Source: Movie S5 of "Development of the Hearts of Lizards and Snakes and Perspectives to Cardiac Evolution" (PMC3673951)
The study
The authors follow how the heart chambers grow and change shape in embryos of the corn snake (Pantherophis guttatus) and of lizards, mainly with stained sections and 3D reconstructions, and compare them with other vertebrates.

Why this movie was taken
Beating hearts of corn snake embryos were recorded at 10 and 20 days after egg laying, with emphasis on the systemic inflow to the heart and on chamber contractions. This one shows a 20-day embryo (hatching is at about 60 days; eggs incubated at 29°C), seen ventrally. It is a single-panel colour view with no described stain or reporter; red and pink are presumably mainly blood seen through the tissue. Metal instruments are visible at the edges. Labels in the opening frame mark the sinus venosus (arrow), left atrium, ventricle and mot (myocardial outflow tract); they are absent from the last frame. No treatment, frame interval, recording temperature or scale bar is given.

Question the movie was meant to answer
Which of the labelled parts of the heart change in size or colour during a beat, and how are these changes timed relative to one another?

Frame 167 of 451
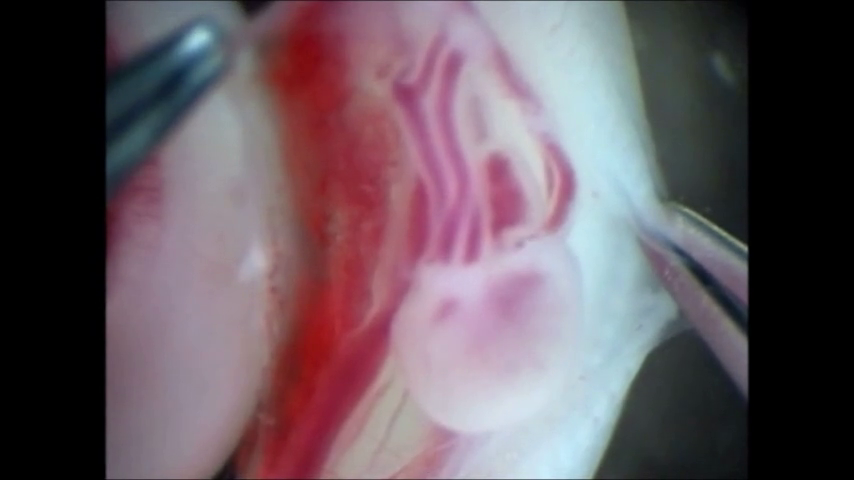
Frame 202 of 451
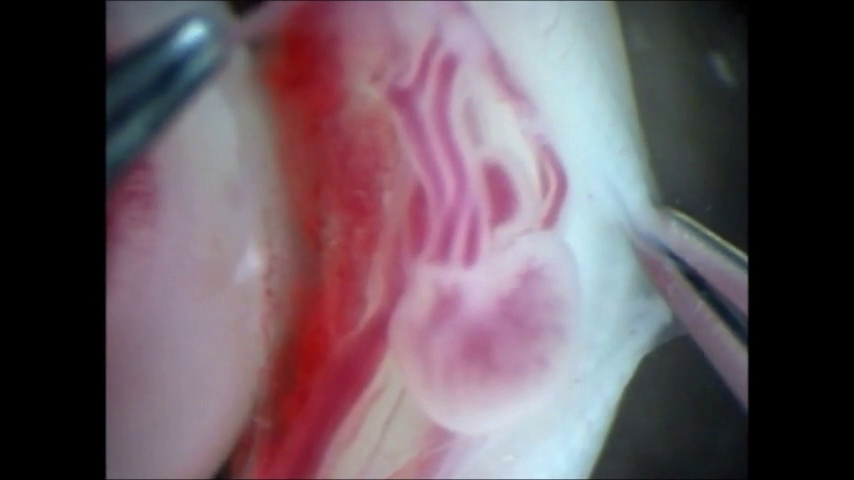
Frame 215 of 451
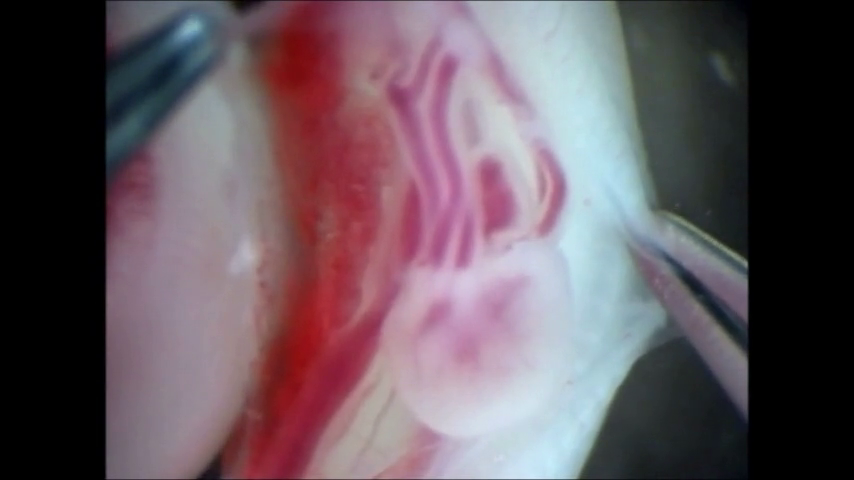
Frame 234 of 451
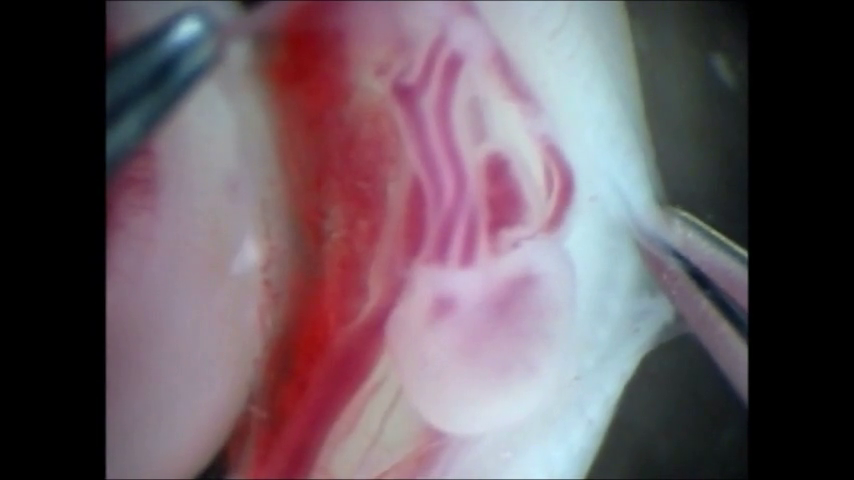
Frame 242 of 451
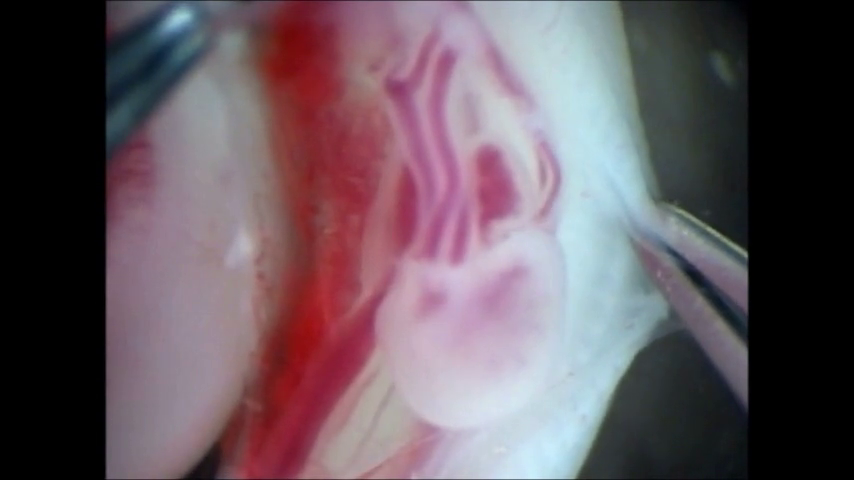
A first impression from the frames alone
The left atrium refills fast at an age when pulmonary return should be small. Seen in frames: the left atrium is a large blood pool that begins to re-expand while the ventricle is still reddening (about frames 253-263 and 363-373) and is broad again through systole. The notes credited pulmonary venous return. Established knowledge: an embryo in the egg exchanges gas through its extraembryonic membranes, its lungs are not ventilated, and amniote embryos commonly have openings in the atrial septum. Inference: much of the left atrial blood may be systemic or chorioallantoic blood crossing from the right atrium, with the sinus indirectly supplying both atria. This would revise the notes' view that the left atrium is fed separately from the sinus.

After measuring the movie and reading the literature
Left atrium refills steadily; blood source unknown
In a 20-day corn snake embryo the left atrium refilled gradually in all five beats measured, starting while the ventricle was still filling; published sections show openings between the atria at this age, but no test in these movies shows where the blood comes from.

What cannot be settled comes first: no dye, flow or oxygen signal exists in these movies, so the source of the blood in the left atrium is untested.

The timing itself is real. In 5 of 5 beats of this 20-day embryo the left atrium reaches its minimum and begins to grow again 8-10 frames before the ventricle is reddest. By then it has regained 39-50% of its excursion. The result holds at three thresholds, no frames after 150 are duplicated, and S6, seen from the left, gives the same order. The word 'fast' fails: emptying takes 7-9 frames and refilling to 90% takes 24-33, about half the cycle. This is ordinary reservoir filling.

The anatomical part of the proposal is already in print. The source paper reports a septum still incomplete at 42 days and perforations that close around hatching. PMC9285691 tabulates perforations at 20 days in this species, with the primary foramen closed. The 20-day reconstruction shows a small pulmonary vein. With unventilated lungs and a left atrium whose projected area falls 71-87% per beat, substantial crossing from the right atrium is plausible, about 0.55. That is inference.

The movies disagree on the one indirect clue. In S5, as the sinus contracts, the right atrium gains 35-39% of its absorbance excursion and the left only 14-18% (4 of 4 intervals each). The right-side movie S4 gives 36-46% for the right atrium (3 of 3). That suggests the pulse does not pass freely to the left. But in S6 the left atrial window gains 31-34% (4 of 4). Blood around it darkens too, so the right atrium behind may contribute, which I did not correct for. Likewise, left filling leads right filling in S5, but comparing S4 with S6 does not reproduce the lead. I therefore hold the left-right contrast at 0.2.

Backflow from the ventricle is an unlikely main source, because much of the refill occurs while the ventricle is still reddening. A small extra step in the left atrial trace at the ventricular maximum means that a minor backflow, or a pull by the moving ventricular base, is not excluded. Mainly pulmonary return remains possible, about 0.28. Little atrial shunting is seen in later-life snakes, whose perforations have closed.

In short: timing confirmed, speed overstated, openings known, route untested. Sinus dye followed into both atria would decide it.

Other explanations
1. Pulmonary venous return is the main source: about 0.28. For: vein lumen from day 10; weak sinus pulse in the S5 LA. Against: small vein, unventilated lungs, perforated septum, S6 pulse.
2. Mechanical or optical effect as the main cause (ventricular base movement, overlap, blood depth): about 0.1. For: these are projections, and area, width and absorbance disagree on the pulse size; the average LA trace has a brief extra step exactly around the ventricular maximum (area +0.11 from frame 8 to 10 after the minimum, against +0.09 to +0.10 in the preceding pairs of frames, +0.07 after; width and absorbance +0.10 to +0.11 against +0.07). Against: all three measures and a second view show the same overall refill.
3. Ventricular backflow as the main source: about 0.07. For: the same small step at the start of ventricular systole, so a minor backflow is not excluded. Against: 39-50% of the refill precedes the ventricular maximum while the ventricle is still reddening (5 of 5).

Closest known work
PMC9285691 (opened): same species and age, perforations present 10-42 d including 20 d, primary foramen closed from 14 d. It answers the proposed sectioning test. Different: no embryonic flow or beat timing. 
PMC3673951 (source, opened): incomplete septum, perforations closing around hatching; no filling traces.
PMC5532247 and PMC6481585 (not opened; search openings only): reptile sinus venosus, no embryonic LA source in the openings.
Left as new: only the beat-by-beat timing of LA and RA filling in these movies.

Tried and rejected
Checks failed (module, memory), no data. Fixed S5 sinus ROI drifted off target; the red-pixel count that replaced it is noisy. RA component area in S5 merges with a neighbouring vessel, so RA absorbance was used; one beat (frame 253) shows a dip in both atria's absorbance about 13 frames after the minimum, probably an ROI shift. S4 lower sinus ROI dropped for drift. Pulse onset and peak frames for S4 and S6 were picked by hand from the plots. Withdrawn: my earlier statement that LA slope does not rise at ventricular systole (there is a small step) and that LA filling generally leads RA filling (S5 only). Blood colour as an oxygen measure not attempted. Searches for embryonic pulmonary or interatrial flow returned nothing relevant. A like-for-like S6 measurement corrected for the RA behind was not done.

